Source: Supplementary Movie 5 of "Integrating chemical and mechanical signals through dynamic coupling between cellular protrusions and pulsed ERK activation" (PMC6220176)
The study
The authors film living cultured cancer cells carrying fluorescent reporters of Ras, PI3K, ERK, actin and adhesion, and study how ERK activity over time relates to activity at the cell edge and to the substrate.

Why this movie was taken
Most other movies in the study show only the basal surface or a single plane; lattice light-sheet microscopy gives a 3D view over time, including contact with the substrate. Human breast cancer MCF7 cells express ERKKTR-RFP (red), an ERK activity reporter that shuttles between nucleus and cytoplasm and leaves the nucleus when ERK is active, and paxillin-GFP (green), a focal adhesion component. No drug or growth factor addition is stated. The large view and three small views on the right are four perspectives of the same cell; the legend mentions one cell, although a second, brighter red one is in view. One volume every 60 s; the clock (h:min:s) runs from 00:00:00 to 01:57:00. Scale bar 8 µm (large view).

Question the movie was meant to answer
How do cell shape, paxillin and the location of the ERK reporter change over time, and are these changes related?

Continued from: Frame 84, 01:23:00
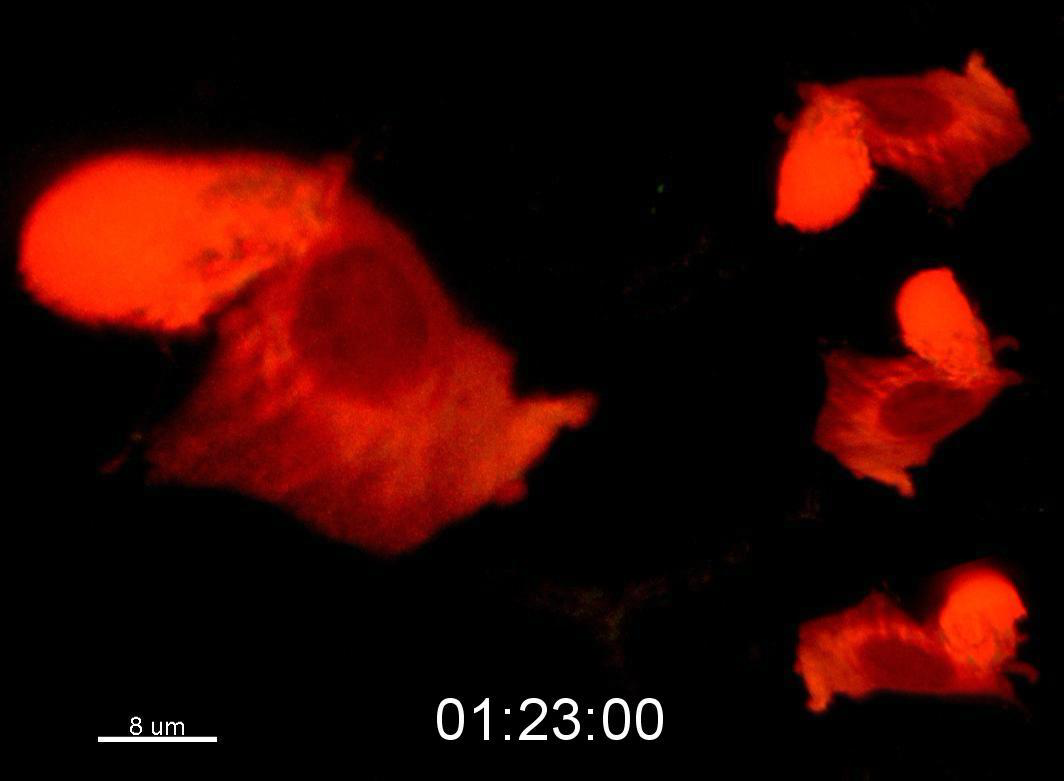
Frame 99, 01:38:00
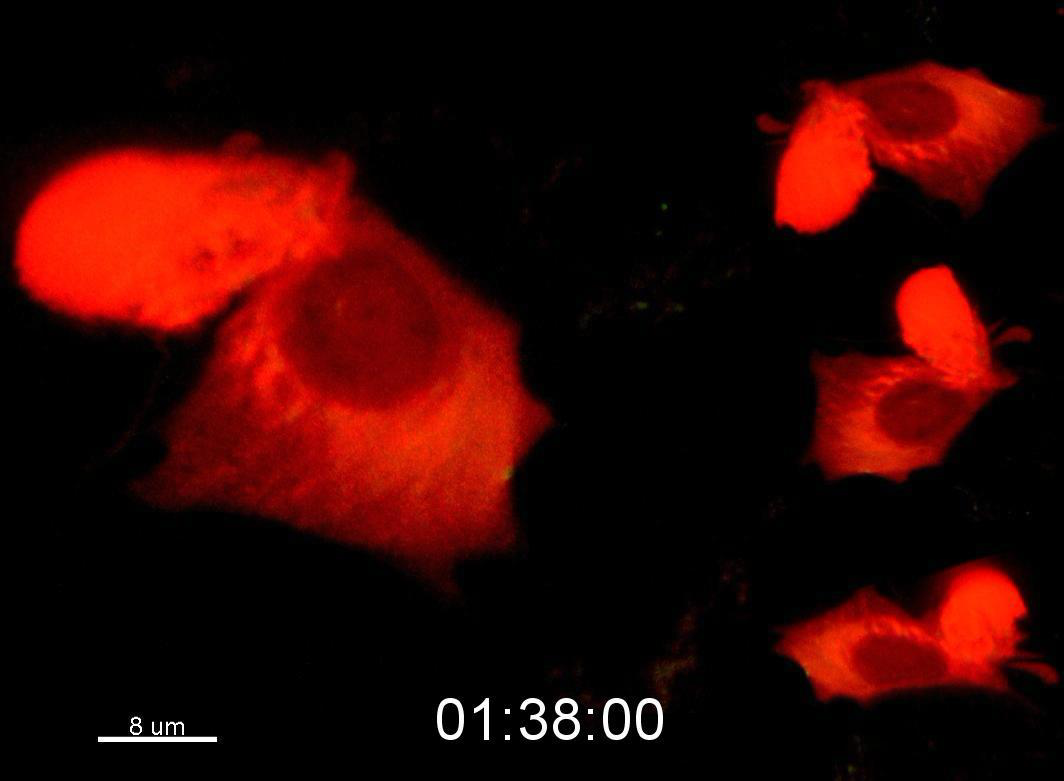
The flatter cell gives up its finger and re-spreads into a broader, more angular shape while ERKKTR remains strongly depleted from the nucleus. The finger's tip, swollen at 86–88 min and rich in diffuse paxillin as well as reporter, thins and shortens by about 3 µm, leaving only a pointed corner by 93 min. With no lasting focal contact along it, it was probably too weakly anchored to resist actomyosin pull.

A new paxillin contact forms beside its base instead: barely visible at 88 min, clear at 90, strongest at 93 and dimmer by 98. It brightens as the finger withdraws and the edge there becomes concave, which fits recruitment under tension, although thinning of the bright cytoplasm could help reveal it.

The blunt lower corner meanwhile extends about 3–4 µm, and a second point forms between it and the contact. The margin beside the nucleus moves back out and the nucleus widens by roughly 1–2 µm, consistent with relief of the earlier squeeze. The cell's free footprint grows by nearly a fifth by 96 min, while the nuclear signal falls slightly further, to about 0.6 of the cytoplasmic signal. A little more export during spreading is possible, but diffuse paxillin brightens too, so uneven thickness remains an alternative.

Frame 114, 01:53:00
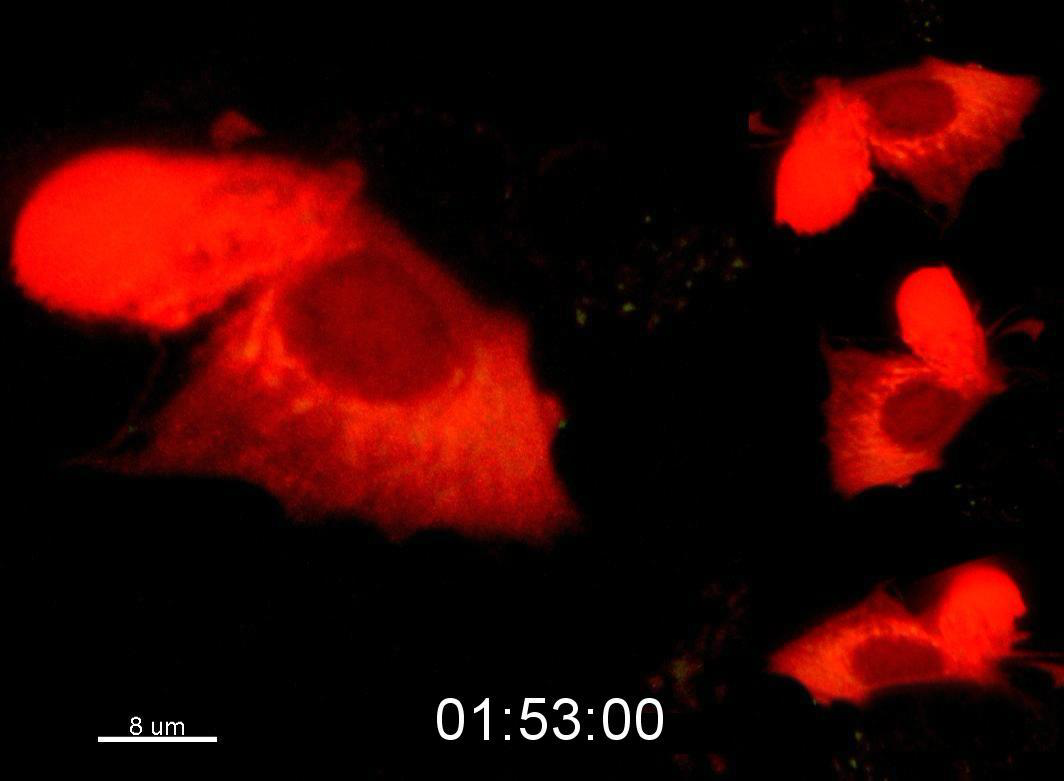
The flatter cell re-polarises into two opposed corners, and its strong nuclear depletion of ERKKTR eases a little. Beside the left-hand cytoplasm the nuclear signal rises from about 0.63 to 0.77 of the cytoplasmic signal, but toward the new dominant corner it barely changes. This could be a small fall in ERK activity or cytoplasm shifting toward that corner; ERK still looks high.

The point that had formed between the lower corner and the paxillin contact extends about 4 µm outward, mostly between 100 and 106 min. The older lower corner withdraws by a similar amount and is absorbed into the scalloped lower edge by about 110 min. On the opposite side, the left-hand corner draws out several micrometres into a thin tip that meets the old strand, on which a paxillin spot is again visible from about 108 min. Actin assembly at both ends, with actomyosin tension between them, could produce this stretch.

The paxillin contact beside the old finger fades by 103 min and is gone by 106, as this edge moves outward, suggesting disassembly, though brighter cytoplasm may hide it. A small lobe then reappears nearby with a paxillin spot at its rim from 111–112 min, perhaps a nascent adhesion. Specks outside the cell also brighten then, so that remains tentative.

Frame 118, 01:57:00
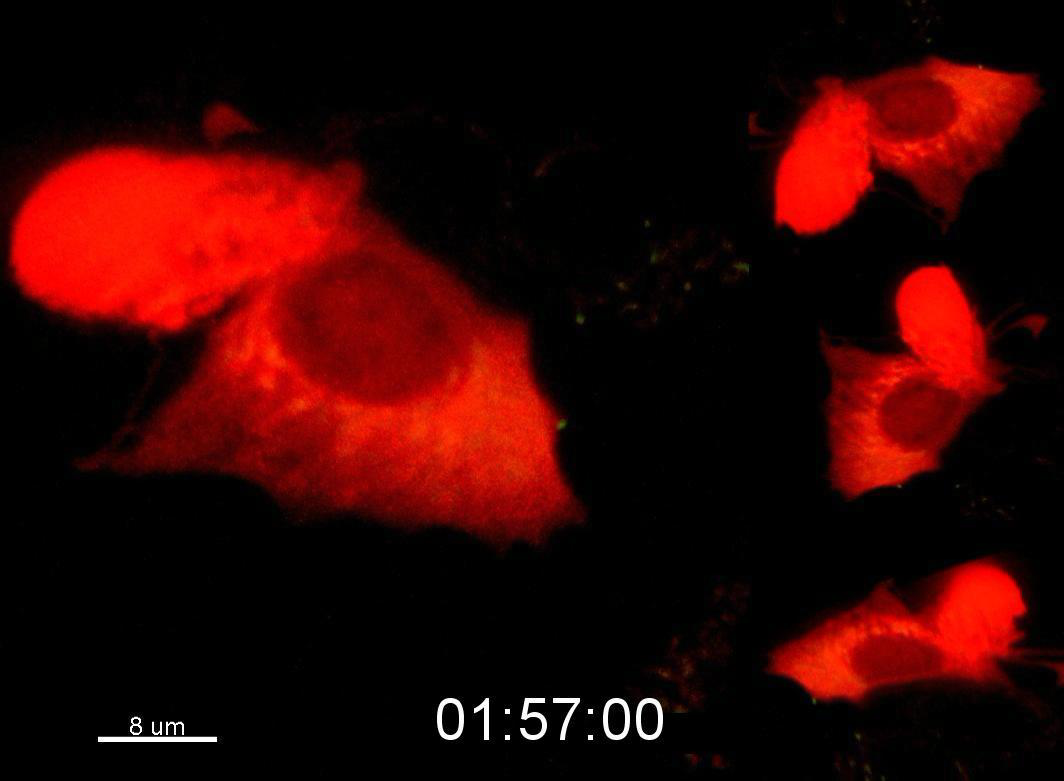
The flatter cell ends the movie with ERK activity still high and its two-cornered shape largely kept: ERKKTR stays depleted from the nucleus, with no clear change over these four minutes. The paxillin spot at the rim of the small lobe holds its position and looks slightly stronger from 115 min, while specks outside the cell fluctuate. This strengthens the tentative reading of a nascent adhesion. The lobe itself flattens as the edge below it moves out by about half a micrometre, leaving a straighter margin that meets the contact; the adhesion probably pins this edge while actin assembly fills in beside it. At the left-hand tip the faintest end shortens by less than 1 µm while thicker cytoplasm advances 1–2 µm into it, so the thin tip fills in rather than simply withdrawing. Part of the lower edge draws in, probably through contraction.

Over the whole movie, ERK shifts from low to high over about 40 minutes and never returns to its starting state, whereas protrusions change within minutes and contacts over minutes to tens of minutes. Within the high state, nuclear depletion eases slightly while the cell contracts, deepens as it throws out the fold and re-spreads, and eases again as spreading ends. That hints at coupling, but thickness changes also affect contrast, and one unperturbed cell cannot show which drives which.

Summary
ERKKTR reports the balance between active ERK and phosphatases. ERK phosphorylation drives the reporter out of the nucleus, while dephosphorylation lets it return. The flatter MCF7 cell starts with low ERK activity: its nucleus is about 2.3 times as bright as its cytoplasm, and elongated paxillin adhesions lie just outside its visible edge. With no stimulus stated, the ratio falls to about 1.7 at 12 min and 1.0 at 27 min, then to 0.8–0.9 by 43–48 min. It never returns to its starting value. It stays at about 0.85–0.9 until 75 min, drops to about 0.7 at 76–81 min and 0.6 by 96 min, then eases to about 0.7.

The edge works on a faster cycle. Corners extend, probably by actin assembly, and withdraw, probably under actomyosin tension, within minutes. The cell contracts from 45 to about 66 min, becoming round and then angular again. It throws out a fold and finger at 79–83 min, retracts the finger by 93 min, re-spreads until about 96 min, and ends stretched between two corners. Paxillin contacts mark sites where the edge stalls, pivots or regrows. The neighbour's ERK state cannot be read.

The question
The movie answers this partly. It clearly shows ERK activity shifting from low to high (0, 29, 43 min), with the raised state lasting to 117 min. It also shows repeated changes in shape and paxillin (17–29, 48–64, 79–98 and 100–117 min). They seem loosely related. The early export overlaps with lower-edge spreading and adhesion turnover, without a clear order. Later, nuclear depletion weakens slightly during contraction, deepens within minutes of the fold at 76–81 min, stays deep while the cell re-spreads, and eases when spreading ends. Some edge events, such as corner retractions and lobes before 76 min, have no matching change. The second step is less certain than the first, because diffuse paxillin brightens at the same time and points to thicker cytoplasm. One unperturbed cell leaves causation open.

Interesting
1. The reporter leaves the nucleus in two steps, a large slow one and a smaller fast one that coincides with a protrusion. I have high confidence in the first as an ERK rise and moderate confidence in the second. Protrusion alone may not be enough: another MCF7 cell in the study makes rapid ruffles that do not adhere to the substrate, and its reporter stays nuclear for 30 min (Movie 7). Adhering protrusions may matter, but light stress or the neighbour's signals could also raise ERK. Add a volume marker, vary light dose, and block protrusion or adhesion mid-movie.

2. The elongated paxillin streaks at the start give way to small spots once ERK is high. ERK promotes adhesion disassembly in other cells (PMC9573968). But lifetimes do not obviously shorten here: two later contacts last nearly half an hour, and the left-hand streak survives about an hour. I have low confidence in a switch. Measure adhesion size and lifetime with a bleach-resistant paxillin tag, with and without MEK inhibition.

3. The nucleus moves about 8 µm and ends roughly 4 µm closer to the neighbour, which drifts the same way, while the most active corners lie away from it. Cell contact may orient the cell; in fly germline stem cells, E-cadherin contacts orient the centrosome (PMC2930853). The shift is clear; the cause is a guess. Compare isolated and paired cells, and block E-cadherin.

